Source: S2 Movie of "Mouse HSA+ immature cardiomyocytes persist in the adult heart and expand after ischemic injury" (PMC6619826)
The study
The authors sort cells from mouse hearts at fetal, postnatal and adult stages by surface proteins, including HSA (CD24) and Caveolin-3 (Cav3), and compare the sorted cardiomyocyte subsets by gene expression, cell cycle, culture and transplantation.

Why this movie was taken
It is part of the culture tests of sorted cells. It shows one HSA+ cardiomyocyte from an embryonic day 15.5 heart (sorted as HSA+ Cav3-), plated on collagen in medium with 20% serum; cultures were kept for up to 1 week. Mice were probably wild-type C57BL/6. Single panel, apparently transmitted light; no fluorescent marker is mentioned, so colour tints should not be read as a reporter. The label gives marker and stage. The clock runs from 00:00 to 28:00; the caption calls it minute:second, but the frame count could also fit about 28 seconds, so the time unit is uncertain. Scale bar 20 µm according to the caption.

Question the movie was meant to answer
What does an isolated E15.5 HSA+ heart cell do in culture during the recording, and does its shape, position or activity change?

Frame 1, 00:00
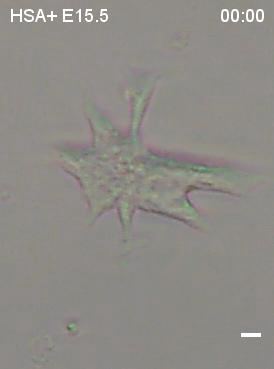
This fetal heart cell, isolated from its neighbours, has attached to collagen and spread into a thin, many-armed star. Its tapering arms end at what are probably integrin-based adhesions, and the inward-curving edges between them suggest that a cortex under actomyosin tension is pulling against those anchors. The thicker centre is granular, probably with organelles such as mitochondria crowded around the nucleus, but transmitted light resolves neither a clear nucleus nor sarcomeres here. By the scale bar the cell spans roughly 200 µm tip to tip, several times the cell size shown by the bar in the authors' companion recording of dividing E15.5 HSA+ cells. The shape shows strong spreading, but absolute lengths here are best treated as provisional.

In E15.5 cardiomyocytes generally, myofibrils are still sparse and loosely aligned. Membrane depolarisation lets in calcium, the sarcoplasmic reticulum adds more, and myosin shortens the sarcomeres; many such cells fire without a pacemaker. Cav3 belongs to muscle caveolae, which take part in T-tubule formation [PMC10281672], so an HSA+ Cav3- cell is plausibly at an immature stage.

The recording tests what this cell does alone: beat, crawl, remodel its arms or stay quiet. Rhythmic inward tugging that recovers would indicate contraction, whereas lasting advance or withdrawal of arms would indicate migration. For now the cell is adherent and apparently intact, without the rounding or blebbing of a dying cell; one frame cannot show whether it beats.

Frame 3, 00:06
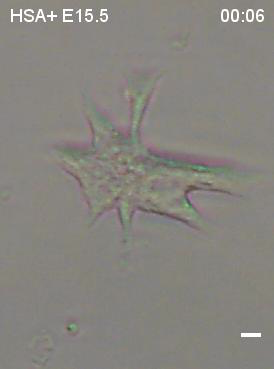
The cell holds its shape over this interval, with no clear contraction, crawling or arm withdrawal. The same arms stay anchored, the notch between the two arms on one side keeps its curve, and the central granules keep nearly the same arrangement. Some faint arm tips look slightly longer or sharper, but this is too close to changes in image sharpness to count as protrusion or as relaxation after a beat.

Steady arms and concave edges fit the earlier idea of cortical tension balanced by adhesion to collagen, though they do not measure force.

The lack of a beat tells us little because of the uncertain clock. If these are six seconds, sampling every three could miss brief calcium-triggered contractions. If they are a fraction of a second, the cell may simply be between beats. Quiescence is equally possible, and the cell still shows no rounding or blebbing.

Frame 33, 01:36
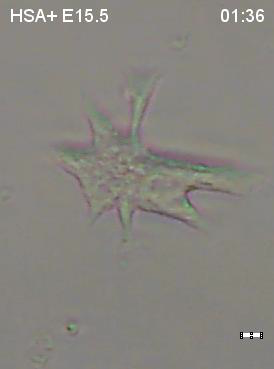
The cell contracts once in this interval and recovers, so it is beating rather than merely adherent. From about 00:51 the body draws in, with the strongest pull near 01:00: the base of the slender upper arm and the notch between the two neighbouring arms each move inward by 1-2 µm by the scale bar, and the flank opposite the long arm comes in by about 1 µm. The cell is back in its resting shape by about 01:12, and nearby debris does not share the movement.

Edges on several sides converging and then springing back fits calcium-activated myosin shortening sparse myofibrils, while adhesions hold the arm tips. Crawling would not reverse like this, and the arms keep their attachment sites.

The speed also bears on the clock. If it reads minutes and seconds, this contraction lasted about 20 s, far longer than a cardiac twitch; the authors' older HSA+ cells shorten and recover within a second or two by their own clocks. If the first digits are seconds, it lasted about 0.3 s, ordinary for a cultured cardiomyocyte. The second reading is much more likely. One twitch does not yet show a rhythm, and calcium remains unseen.

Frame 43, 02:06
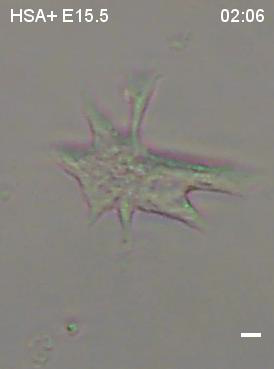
The cell rests between contractions. Through these few moments its arms keep their anchorage, the notch between the two neighbouring arms keeps its curve, and the body shows no inward pull like the one at 01:00. The free tip of the lower of those arms looks a little sharper at times, but this comes and goes without a trend, so I would not call it protrusion.

If the first digits are seconds, about half a second passes here, all within the relaxed phase. Calcium has probably been cleared from the cytoplasm, myosin has let go, and the membrane is probably drifting back toward threshold. The smooth return to one resting shape suggests that the stretched arms and elastic sarcomere proteins set the cell's length between beats; voltage and calcium are not reported by this contrast.

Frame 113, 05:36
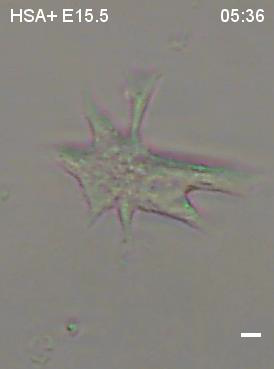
The cell beats three times in this interval, strongest near 02:21, 03:51 and 05:12, and is at rest again by 05:36. Each time the base of the slender upper arm is pulled in by about 2 µm by the scale bar, the notch between the two neighbouring arms retreats by a little over 1 µm, and the flank opposite the long arm moves inward to meet them. Each contraction reaches its peak in about two to three frames, 0.1-0.15 s if the first digits are seconds, and is over within about 0.3-0.4 s.

The beats come roughly 1.4 s apart, like the step from 01:00 to the first of them. In dispersed E14 mouse heart cells on collagen, intervals average about 1.1 s but range from 0.12 to 5.3 s [PMC8178324], so this rhythm is ordinary for an isolated fetal cell.

With no neighbours to drive it, the cell probably depolarises by itself. Its adhesions hold through every beat: the arms keep their sites and the resting outline does not change. The central granules move with each contraction, so cytoplasm is being carried by the shortening myofibrils rather than organelles being transported.

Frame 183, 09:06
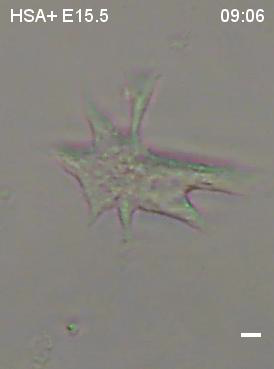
The cell keeps beating, with two contractions centred near 06:42 and 08:21, and is relaxed by 09:06. The intervals lengthen slightly, to about 1.5 and then 1.65 s if the first digits are seconds. Arm anchorage and resting outline stay the same, so there is still no crawling.

The two beats deform the body differently. At 06:42 the notch between the two neighbouring arms retreats most, by about 1.7 µm by the scale bar, and the central granules move little. At 08:21 the granules first edge toward the long arm and then swing about 2 µm the other way, while the notch moves less. The same excitation may therefore recruit myofibrils in different parts of the cell unequally, or start from different places; immature, poorly aligned myofibrils would make that easier. Movement alone cannot separate uneven calcium from uneven contractile strength.

Slight softening of the granules at 09:06, without any inward pull, is an imaging effect and not a beat.

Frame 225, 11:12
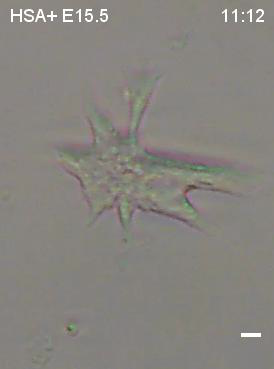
The cell beats at about 09:27 and 10:42, relaxing within about 0.2 s each time, and is drawn inward again at 11:12. In all three postures the base of the slender upper arm and its junction with the long arm shift roughly 2-3 µm toward the body by the scale bar, the notch between the two neighbouring arms retreats by about 1 µm, and nearby debris stays still. The central granules swing away from the long arm each time, the pattern seen at 08:21.

If the first digits are seconds, the step from the previous beat to 09:27 is about 1.1 s and the next about 1.25 s, a little faster than before. That fits an isolated cell whose own depolarisation sets a rhythm that wanders from beat to beat.

The 11:12 posture comes only about 0.5 s after 10:42. It could be a premature beat, from an early spontaneous calcium release for example. However, from 11:00 the posture flips from one frame to the next instead of passing through smooth stages, so frames are probably missing or out of sequence there, and the early timing should not be trusted.

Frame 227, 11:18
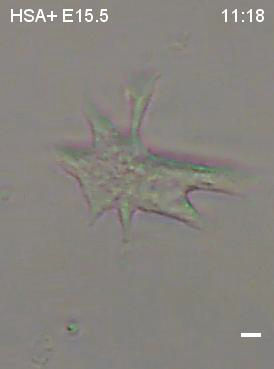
The cell is back in its relaxed shape, having left the inward posture of 11:12. The junction between the slender upper arm and the long arm lies outward again by roughly 2-3 µm by the scale bar, most of the change being present by 11:15, and the lower edge straightens. The arm attachments stay in place and nearby debris does not share the displacement, arguing against stage drift.

In cardiomyocytes generally, the sarcoplasmic reticulum pump SERCA and the sodium-calcium exchanger clear calcium, so cross-bridges let go. Here, stretched anchored arms and elastic proteins such as titin probably then pull the body back out.

The return looks faster than in the earlier beats, which took about 0.2 s to relax if the first digits are seconds. Because frames here do not follow one another smoothly, that extra speed is probably not the cell's own, and no relaxation rate should be read from it.

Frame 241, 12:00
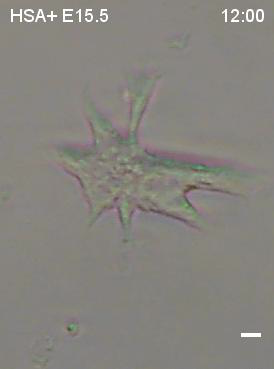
The cell contracts again. Apart from a brief partial inward posture at 11:21, within the same uneven stretch of recording, it is relaxed through 11:54; the pull is under way by 11:57 and strongest at 12:00. The base of the slender upper arm and its junction with the long arm are then drawn about 3 µm toward the body by the scale bar. The central granules first edge toward the long arm, then swing nearly 3 µm away from it. The notch between the two neighbouring arms retreats by about 1 µm, while debris holds still and arm tips move much less.

The relaxed phase has probably ended in a new depolarisation and calcium release that switches on the same poorly aligned myofibrils. The granules' change of direction suggests that the region toward the long arm shortens slightly first and is then overpowered by the rest of the body, though the wave of activation itself is not visible.

If the first digits are seconds, 12:00 follows the clear beat at 10:42 by about 1.3 s, in line with the earlier spacing. The 0.8 s step from 11:12 falls across the uneven stretch and is not a reliable interval.

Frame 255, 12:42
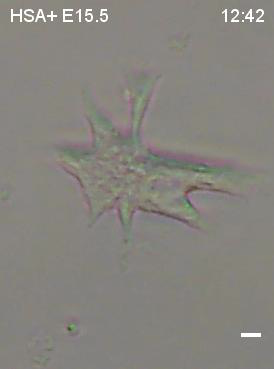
The cell relaxes from the 12:00 contraction and then rests, completing the cycle. The base of the slender upper arm and its junction with the long arm move back outward by roughly 3 µm by the scale bar. Most of this return is over by 12:06, and the body is at its resting length by about 12:12, with the lower edge smooth again. The arm tips keep their anchorage, and no new inward pull appears through 12:42.

The contraction rises in about 0.1 s and relaxes in about 0.2 s if the first digits are seconds, like the beats since 01:00. The slower return fits calcium removal that lets myosin detach, after which the stretched arms and elastic sarcomere proteins probably restore the body's length. Membrane potential is probably recovering and drifting back toward threshold during the rest, though this contrast shows neither voltage nor calcium.

The quiet phase already lasts 0.5 s. That is still well inside the 1.1-1.65 s cycle of this cell, so the rest is part of the rhythm and not a pause.

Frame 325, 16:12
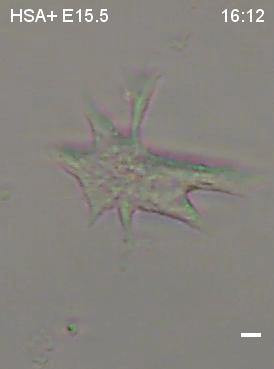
The cell beats at 13:18 and again at 15:09 and is relaxed by 16:12. At 13:18, about 1.3 s after 12:00 if the first digits are seconds, the notch between the two neighbouring arms retreats by 1.5 µm by the scale bar and the central granules hardly move. At 15:09 the granules swing about 3 µm away from the long arm and the junction of the upper and long arms is pulled in by about as much, while the notch moves less. The cell therefore switches between its two patterns from one beat to the next.

The longer step between these beats is not evidence of a pause. The image is frozen from about 14:21 to 15:00, so the true interval is unknown and a beat could have gone unrecorded.

The cell returns to the same resting shape both times, with the slender arm, the neighbouring arms and the lower edge in their former places. Adhesion and passive elasticity probably restore it, and net crawling remains undetectable.

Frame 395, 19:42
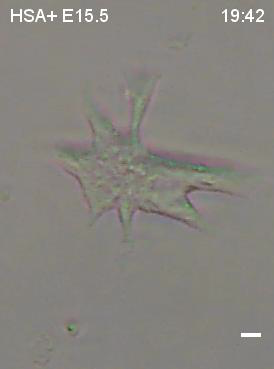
The cell contracts at 16:27, 17:30 and 19:18, with a partial inward posture around 18:24 that is probably a fourth beat, and is relaxed again by 19:42. At 17:30 and 19:18 the base of the slender upper arm is pulled in by about 2 µm by the scale bar and the notch between the neighbouring arms by about 1 µm, and the flank opposite the long arm comes in with them. Recovery takes about 0.2 s if the first digits are seconds.

The image stalls just after 16:27 and again from about 18:21 to 18:30. The first stall hides the relaxation, and the second catches the cell only part-way through its movement. The apparent intervals of about 0.9-1.3 s here are therefore approximate. They suggest continued beating and perhaps a slightly quicker rhythm, but not a measured acceleration.

At 19:42 the lower edge looks uneven, but neither the arm base nor the notch is pulled in, so the myofibrils are not visibly shortening. The arms keep their anchorage and the cell shows no crawling or lasting retraction.

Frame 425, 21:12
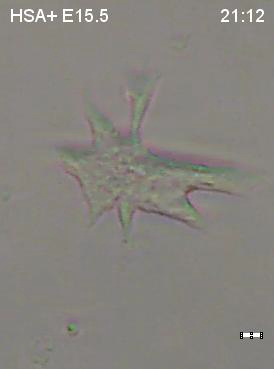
The cell beats once more, at about 20:33, and is otherwise relaxed through 21:12. The body draws in over about 0.1 s if the first digits are seconds: the base of the slender upper arm moves nearly 2 µm by the scale bar, the notch between the two neighbouring arms retreats by about 1.5 µm, and the opposite flank comes in by almost 1 µm. The resting shape is regained by about 20:45.

This beat follows the one at 19:18 by about 1.25 s, so self-excitation continues at much the same pace. Inward movement from several sides fits one calcium release acting across the body, with the anchored arms limiting how far the outline can move.

For the rest of the interval the arm tips hold their attachments and the outline is unchanged. The full return to resting length argues against contracture, suggesting that calcium is cleared well enough between beats for myosin to let go.

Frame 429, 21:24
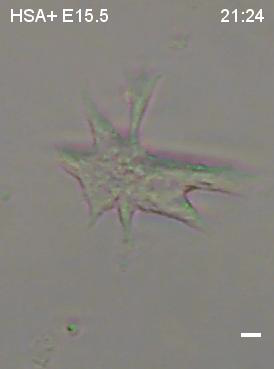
The cell begins another contraction. It is relaxed at 21:18, the pull has started by 21:21, and by 21:24 the base of the slender upper arm and its junction with the long arm sit roughly 2 µm closer to the body by the scale bar. The notch between the two neighbouring arms and the opposite flank have each moved in by about 1 µm, and the lower edge is kinked near its inner end. The central granules shift first toward the long arm and then the other way, as at 12:00. Nearby debris does not move.

The sudden start from rest fits a calcium release that activates myosin across the body, probably triggered by spontaneous depolarisation, while adhesions hold the ends. The granules' reversal again suggests that one region starts shortening slightly before the rest.

If the first digits are seconds, the pull develops within about 0.1 s and comes only about 0.9 s after the beat at 20:33. That is a short cycle for this cell, so its pacing varies from beat to beat.

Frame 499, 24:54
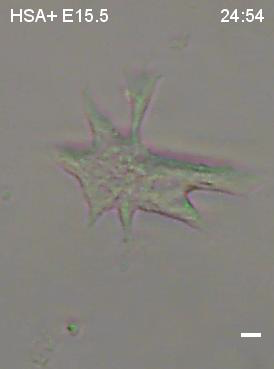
The cell completes the contraction begun at 21:24, beats twice more, and is at rest by 24:54. The inward pull peaks at about 21:27-21:30 and is released by about 21:36, when the base of the slender upper arm and the lower edge are back in place, so this was a full beat.

The next two contractions peak at about 22:57 and 24:15. At 22:57 the central granules first move nearly 2 µm toward the long arm by the scale bar, then swing almost 3 µm the other way. At 24:15 the granules move only about 1 µm and the notch between the two neighbouring arms retreats more. The cell is again switching between two mechanical patterns, probably because different myofibril regions shorten first or more strongly.

The intervals are about 1.5 and 1.3 s if the first digits are seconds, so the short cycle before 21:24 was followed by the usual pace. At 23:45 the cell rests between these beats. The arms keep their collagen anchorage, with no net crawling or sustained contracture.

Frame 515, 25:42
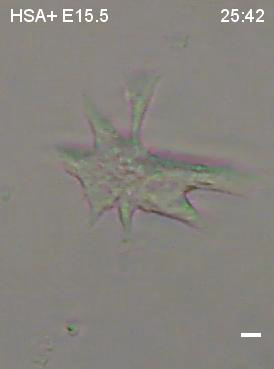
The cell contracts again at 25:42. It is still relaxed at 25:39; one frame later the base of the slender upper arm is drawn about 2 µm toward the body by the scale bar, the notch between the two neighbouring arms has retreated by about 1.4 µm, and the flank opposite the long arm has come in by almost 1 µm. Most arm tips and nearby debris stay in place. The central granules barely shift, so this beat draws the outline in from both ends with little net displacement of the centre.

Shortening from opposite sides at once fits one calcium release activating myofibrils across the body, with anchored arms limiting the movement. The opposing pulls appear nearly balanced here, unlike the beats in which the centre swings.

If the first digits are seconds, the pull develops within about 0.05 s and comes about 1.5 s after the beat at 24:15. That is near this cell's usual spacing, about 1.4 s with variation, and not the 0.8 s suggested by the step from 11:12 to 12:00.

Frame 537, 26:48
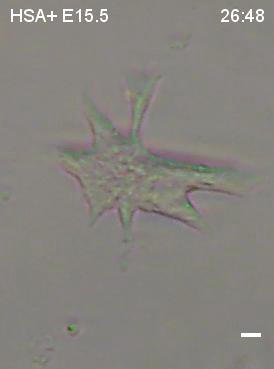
The cell relaxes from the 25:42 contraction and then rests. The pull is held through about 25:48; the base of the slender upper arm is then partway back at 25:51-25:57 and at its resting position from about 26:00. The flank opposite the long arm and the notch between the two neighbouring arms straighten outward in step, while the arm tips stay anchored. Recovery on several sides fits myosin releasing across the body as calcium falls, with the stretched arms and elastic sarcomere proteins probably restoring its length.

If the first digits are seconds, the whole contraction and recovery takes about 0.3 s, and the cell then rests for at least 0.8 s without another inward pull. That is an ordinary diastolic phase for this cell, whose beats have mostly come 1.1-1.65 s apart, so the quiet moments at 26:27, 26:36 and 26:48 do not indicate failing or absent pacemaking. Calcium and voltage themselves remain unseen.

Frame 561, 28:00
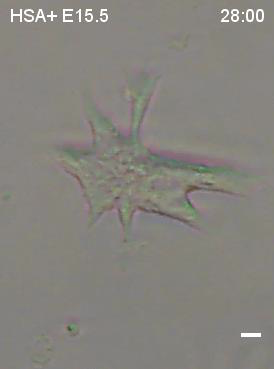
The cell beats a final time, around 27:33-27:45, and ends the recording relaxed. At the peak near 27:39 the base of the slender upper arm is pulled in by about 2 µm by the scale bar, the notch between the two neighbouring arms by nearly as much, and the flank opposite the long arm comes in by about 1 µm. The central granules shift only about 1 µm, and by 27:48 the outline is back at rest.

If the first digits are seconds, this beat comes about 1.9 s after 25:42, the longest step seen without a stall in the image. It is a slow cycle and not an arrest, and the contraction that follows is as strong as the others. Spontaneous depolarisation probably takes a variable time to reach threshold.

Overall, this isolated fetal HSA+ cell beats throughout the recording, at about 43 per minute on that clock, returns to nearly the same shape each time and shows no detectable crawling. Calcium, voltage and sarcomeres remain unseen.

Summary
This isolated fetal heart cell stays spread and anchored to collagen and beats throughout the recording, without neighbours. About 20 full contractions are visible, the first at 01:00 and the last at 27:39; a partial one near 18:24 and an inward posture at 11:12 fall where the recording is frozen or uneven, so their timing is unsafe. In each beat the base of the slender upper arm is drawn 2-3 µm inward by the scale bar, the notch between two neighbouring arms about 1-2 µm and the opposite flank about 1 µm, while arm tips move much less. The body then returns to the same resting shape.

If the first clock digits are seconds, a contraction rises in 0.05-0.15 s, is over in 0.3-0.4 s, and repeats every 1.4 s on average (0.9-1.9 s), or about 43 per minute. That resembles dispersed E14 mouse heart cells on collagen, whose intervals average 1.1 s with a wide spread [PMC8178324]. Read as minutes and seconds, each contraction would last about 20 s, which is implausible for a cardiac twitch.

In cardiomyocytes generally, depolarisation raises calcium, myosin pulls on sarcomeres, and calcium removal lets them lengthen. Here, adhesions probably limit the movement, and stretched arms and elastic sarcomere proteins probably restore the shape. The movie shows the movement, not voltage, calcium or sarcomeres.

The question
The cell beats spontaneously and repeatedly while its arms stay attached, so the movie answers the question clearly for activity. Shape changes are small, brief and reversible, and position is stable: 00:00, 12:42 and 28:00 show nearly the same outline and anchorage, with no detectable crawling, division or lasting retraction. The rhythm is continuous but moderately variable. The absolute rate depends on reading the clock as seconds, and absolute lengths on a scale bar that may be wrong. One cell cannot show how HSA+ cells behave in general, or compare them with other subsets; nothing here shows that the HSA+ Cav3- state causes the beating.

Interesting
1. The cell contracts in two patterns. In some beats (12:00, 15:09, 22:57) the central granules edge toward the long arm, then swing 2-3 µm away from it; in others (06:42, 13:18, 25:42) the centre moves 1 µm or less and the notch between the two neighbouring arms retreats more. The two movements trade off strongly across 19 beats. Excitation may start at different sites, or calcium may recruit regions unequally. The difference is fairly secure, its cause is not. Fast calcium imaging with traction force microscopy, then alpha-actinin staining of the same cell, would test this.

2. The beat interval varies by about 17% around its mean, with a short cycle near 0.9 s (20:33 to 21:27) and a long one of 1.9 s (25:45 to 27:39), yet contraction strength is kept. Pacemaking inside the cell may wander as spontaneous depolarisation reaches threshold sooner or later. Autonomous beating is secure; the source of the variation is open. Longer video with calcium and voltage dyes, then blocking HCN channels or ryanodine receptors, could separate membrane-driven from store-driven firing.

3. The cell spans roughly 200 µm by the scale bar, whereas dividing E15.5 HSA+ cells in the authors' companion movie are some 30-60 µm by theirs. The bar may be uncalibrated, or this cell may be unusually spread or multinucleated. If the bar is wrong, every length given here changes in proportion, but timing does not. Calibrating the scale, staining nuclei and cardiac troponin, and comparing many sorted cells would settle it.

